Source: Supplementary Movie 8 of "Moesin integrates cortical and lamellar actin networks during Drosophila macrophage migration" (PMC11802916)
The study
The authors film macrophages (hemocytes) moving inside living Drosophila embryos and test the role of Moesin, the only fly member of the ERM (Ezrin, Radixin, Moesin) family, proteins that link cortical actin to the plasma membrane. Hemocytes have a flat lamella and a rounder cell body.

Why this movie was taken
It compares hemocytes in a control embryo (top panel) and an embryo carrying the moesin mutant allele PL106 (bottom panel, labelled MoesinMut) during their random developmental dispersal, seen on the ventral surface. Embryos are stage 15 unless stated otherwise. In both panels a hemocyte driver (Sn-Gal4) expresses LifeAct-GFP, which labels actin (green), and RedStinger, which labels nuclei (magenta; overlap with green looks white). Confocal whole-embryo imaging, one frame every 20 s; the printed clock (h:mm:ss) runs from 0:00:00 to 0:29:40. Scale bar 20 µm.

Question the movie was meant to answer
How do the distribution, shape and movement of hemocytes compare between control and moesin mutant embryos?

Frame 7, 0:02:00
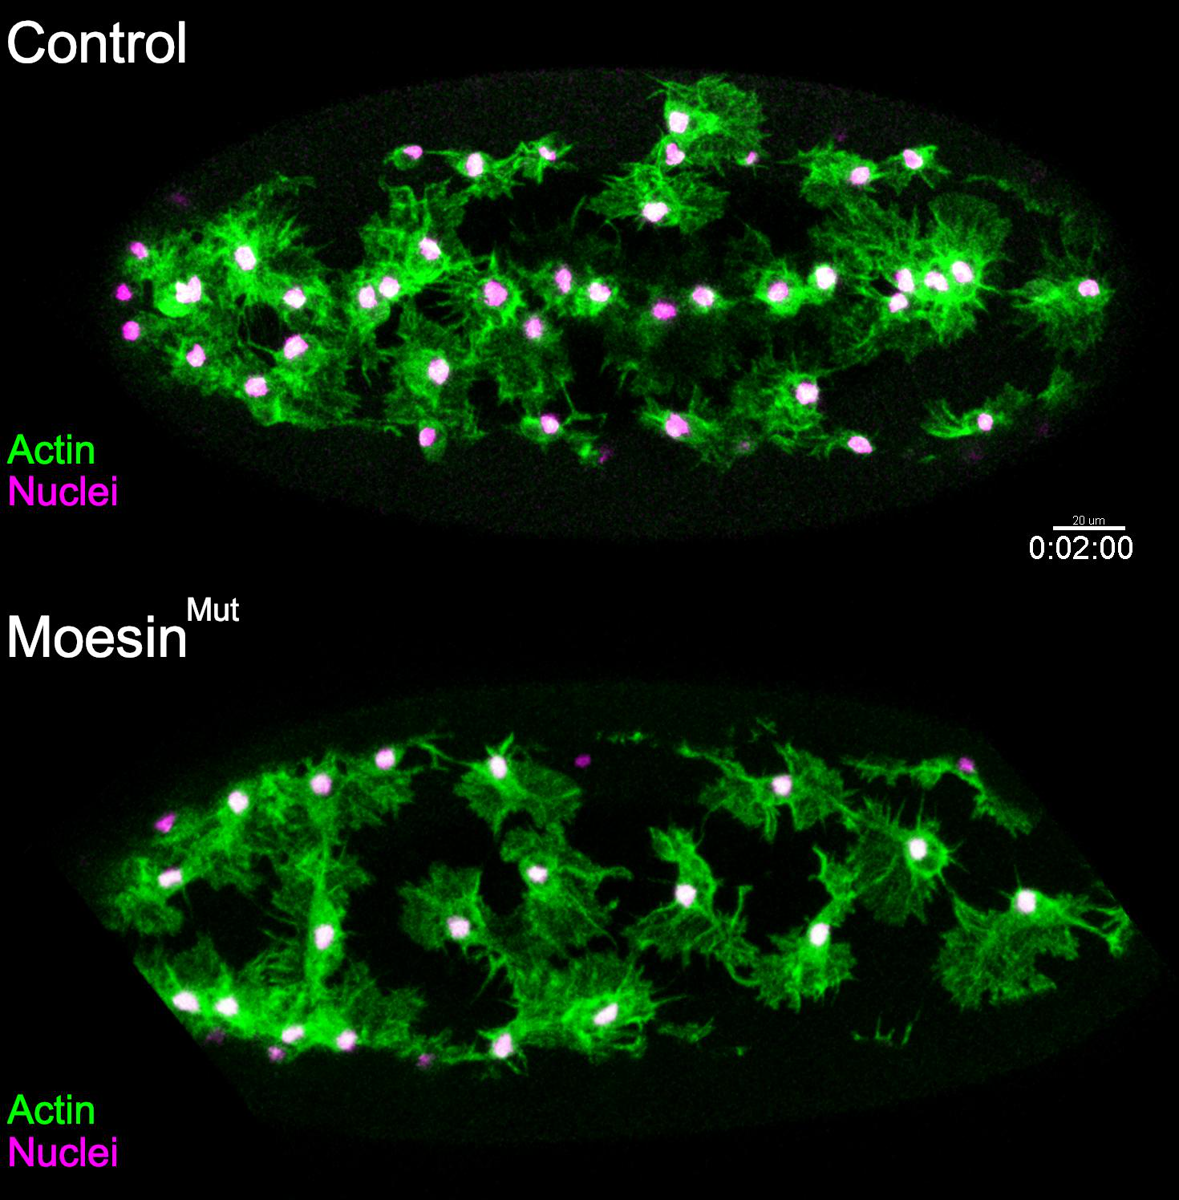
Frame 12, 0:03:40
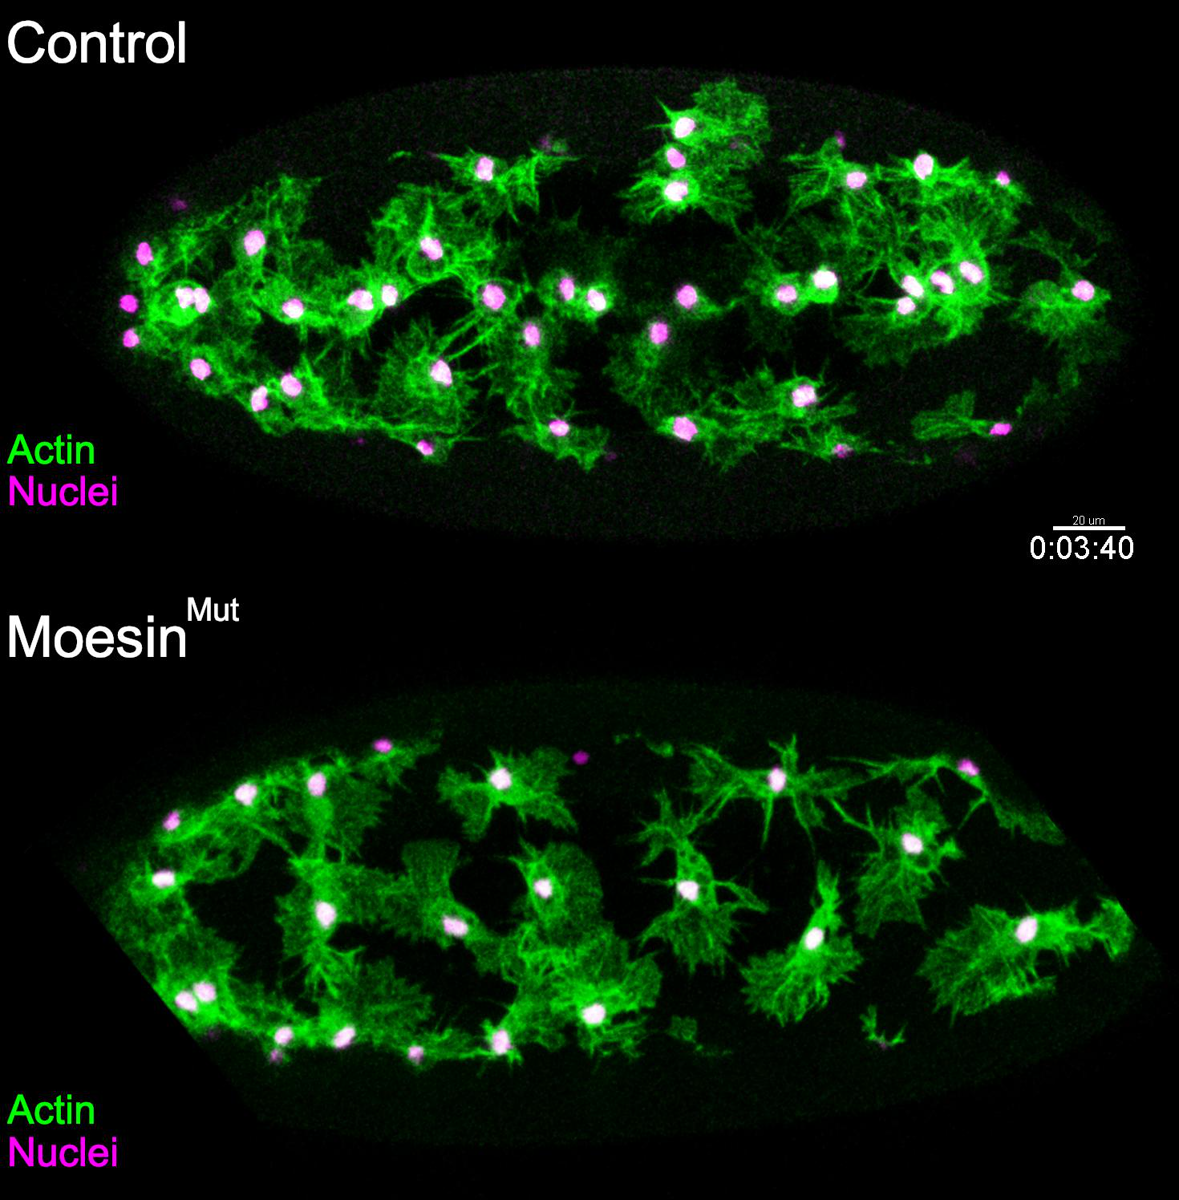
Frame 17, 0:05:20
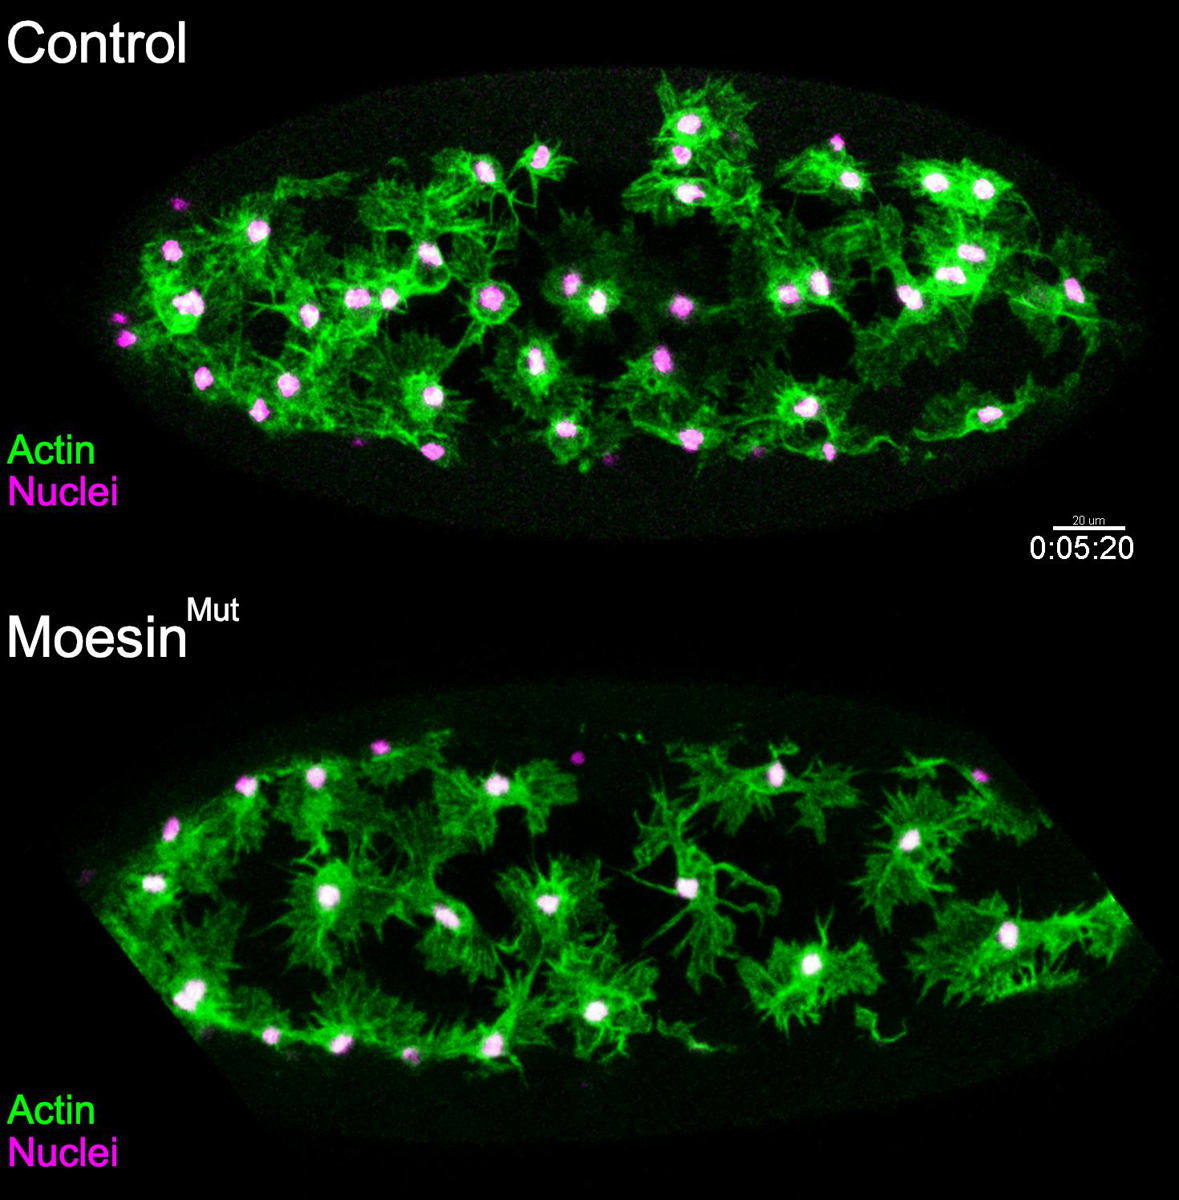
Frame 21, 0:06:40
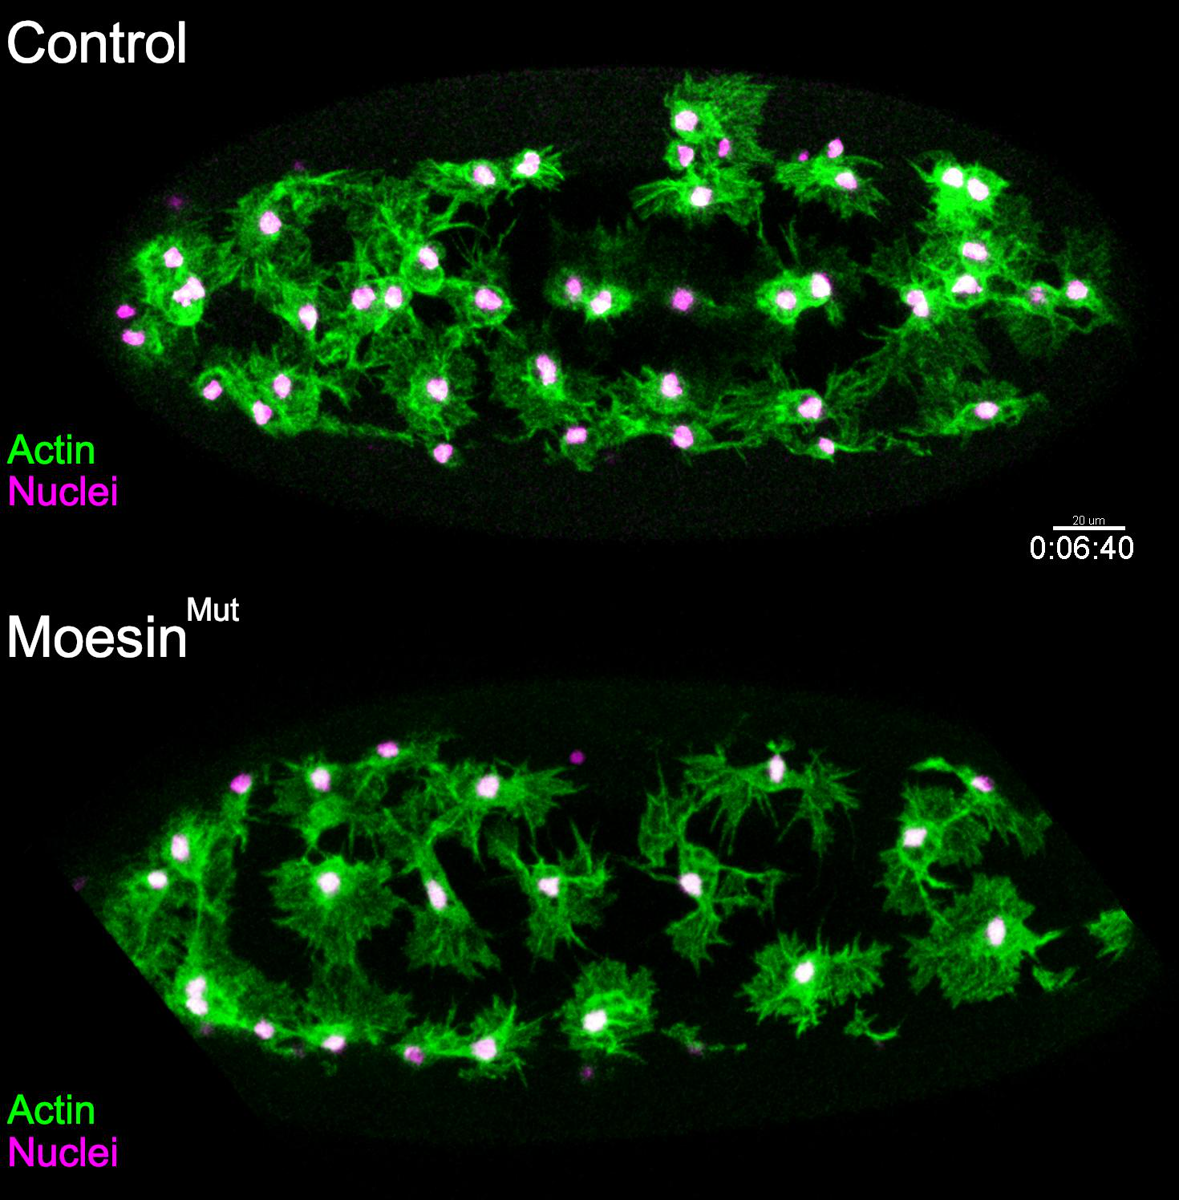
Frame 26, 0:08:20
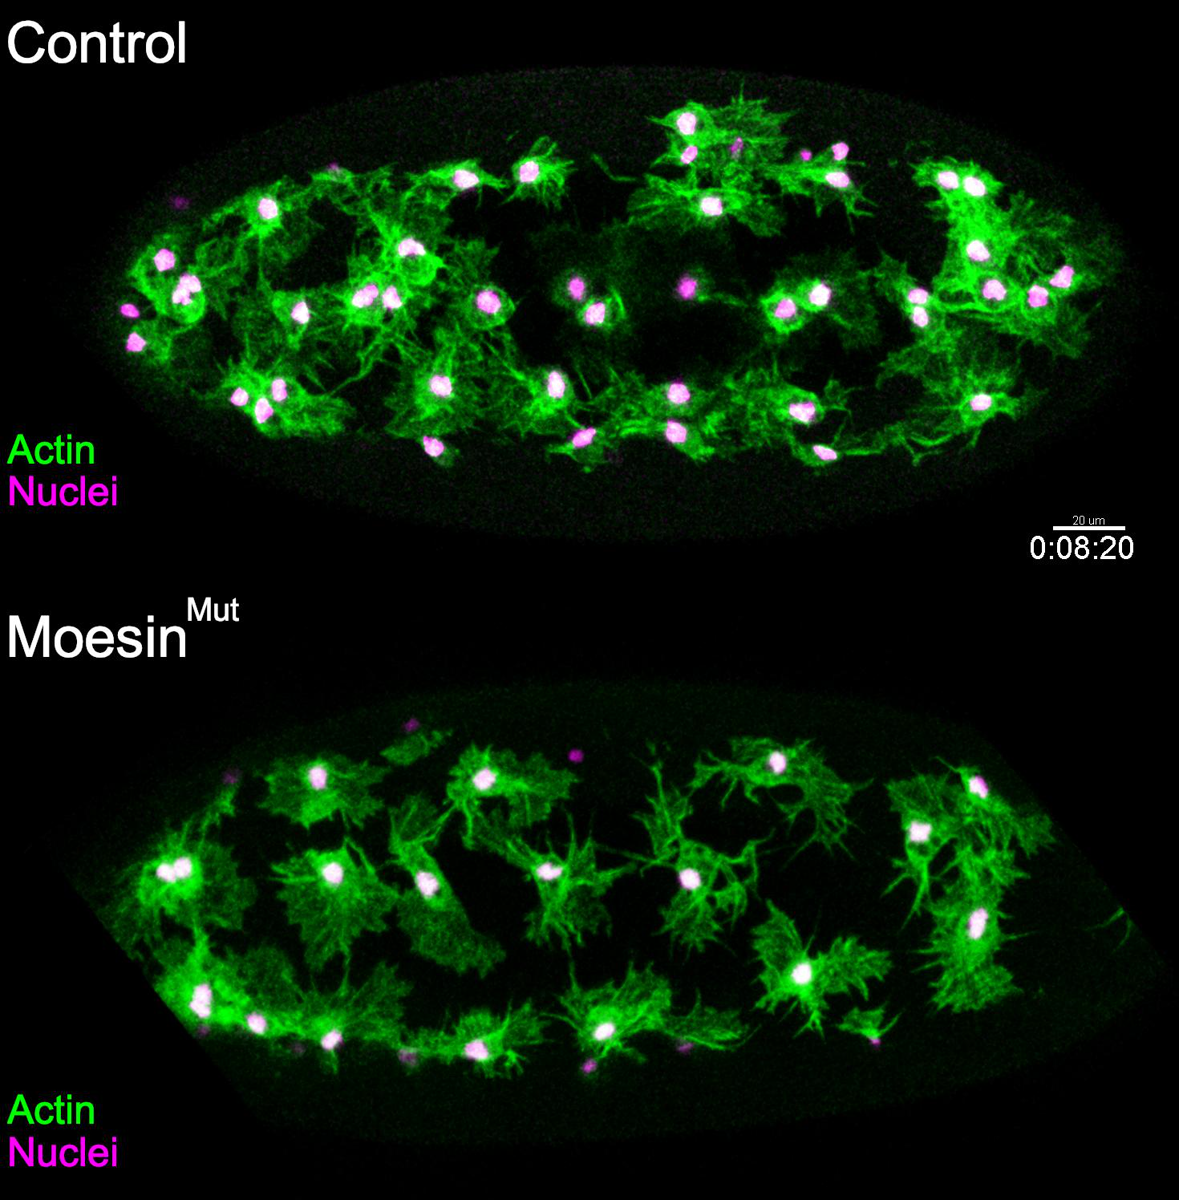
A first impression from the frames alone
An actin-bright midline hemocyte dims within about 1-2 min and then stays nearly still to the end. Seen: in frames 1-7 this nucleus sits in a bright LifeAct body next to a nucleus that later leaves for the flank. By position continuity, it has lost most of its LifeAct signal by frames 8-11. Through frame 90 it remains a lone, RedStinger-dominated nucleus with a faint halo and little travel, while other hemocytes rearrange around it. Its brightness falls abruptly, so it did not simply start faint. Inference: the cell may have dropped into a deeper space beside the nerve cord, or dismantled its lamella and become quiescent. Focus loss is the main alternative, because the nucleus also looks softer. The earlier notes describe slow, faint midline cells but not this switch.

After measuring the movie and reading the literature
A midline fly macrophage fades from view
One macrophage on the belly midline of a control fly embryo loses more than half of its visible actin signal, but its nucleus later fades and blurs as well, so it has more likely moved deeper into the embryo than gone quiet, although depth could not be measured.

First, what could not be tested: no z-stack and no nerve-cord marker is available, so neither depth nor a pore can be shown. The other movies opened are close-ups.

Seen: in the control embryo two macrophages sit side by side on the midline. The right one is bright in LifeAct and the left one dim. The left one moves to the flank and brightens; the right one stays and fades. The two nuclei remain separate, so this is one cell that dims. Its first 20-s drop is the largest of any control track at that moment and is not a panel-wide change. About a quarter of the body signal goes in a minute, nearly half by three minutes, and the floor comes near seven, slower than first described.

The nuclear marker then declines to about half, while the other 13 midline-band tracks keep 80-114%. Because the nuclear channel is clipped until about frame 60, its early decline was hidden. The nuclear edge also becomes softer than in most unclipped nuclei. The partner changes the other way on leaving the midline. I infer that the cell ends deeper, at about 65%.

Several results limit this. The first drop has no measurable blur and little red loss, so it may be a true change in cell shape or actin. The relation between dimming and softness is significant in only 3 of 10 cells and is biased by clipping. Joint loss of both colours also appears in 3 of 19 off-midline tracks. Bright-to-dim changes occur in 2 of 10 bright midline tracks and 1 of 10 others, and in 0 of 15 mutant tracks: too few, from one embryo each, to claim a midline or genotype effect.

Quiescence is poorly supported. A process, a thin strand shared with a neighbour and actin patches appear up to frame 48, and four stiller cells stay bright. Later than that the cell is too faint to judge.

The source paper does not describe the event in the text and figures read; Fig. 3a matches the movie's opening, before the change. The nearest known result is that stage 15 macrophages sit in midline pores of the nerve cord (PMC7428013), in fixed embryos. What remains new is one possible live example without depth data.

Verdict: real dimming of one cell, probably a change of depth, of low interest unless the original stack shows the entry.

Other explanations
1. Shape or actin change first, then sinking: about half likely as the first step of the best explanation, and about 15% as the whole story for the actin part with an unrelated red decline. For: abrupt early green drop without blur; the body looks compact and brightest just before. Against: later red loss and blur.
2. Lamella dismantled and cell quiescent: about 5%. Against: processes and actin patches to frame 48; equally still cells stay bright. After frame 48 the cell is too faint to judge, so late quiescence is not excluded.
3. Focus or tilt, including tissue moving locally with a passive cell: about 12%. A global shift is disfavoured, as tracks 22 and 29, about 100 and 220 px away on the same line, end within about 10% in both colours. Local tissue movement is not excluded.
4. Photobleaching: under 3%; panel means fall 10-15%.
5. Identity swap: under 3%.
6. Cell death or loss of reporter: about 5%. Late loss of both colours fits; no fragmentation was noticed.

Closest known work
Nearest: PMC7428013 (opened). Fig. 1 legend: stage 15 macrophages sit within midline pores spanning the nerve cord. Same stage and midline. Differs: fixed, immunostained, no live entry and no LifeAct change. What is left as new is only a possible live example in one cell, without depth data.
PMC7991785 (opened): review, embryonic hemocytes enter the ventral nerve cord.
PMC2830251 (opened): midline cells are superficial, and conventional confocals do not reach deep cells; no dimming event in the passages read.
PMC4398973 (opened): hemocyte dispersal and contact inhibition under the ventral surface; no matching event in the passages read.
PMC2860247 (Evans 2010): could not be opened.

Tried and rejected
Set aside: global gain or bleaching, identity swap, immobility as a mark of the change. Dimming as a midline or genotype effect: 2 of 10 against 1 of 10 in control, 0 of 15 in mutant, too few to claim. My first comparison of red used 12 hand-picked tracks; the full set shows 3 of 19 off-midline tracks with joint loss, so the contrast now covers the midline band only. Edge width is distorted by clipping and significant in 3 of 10 cells. The printed scale bar could not be read, so distances stay in pixels.

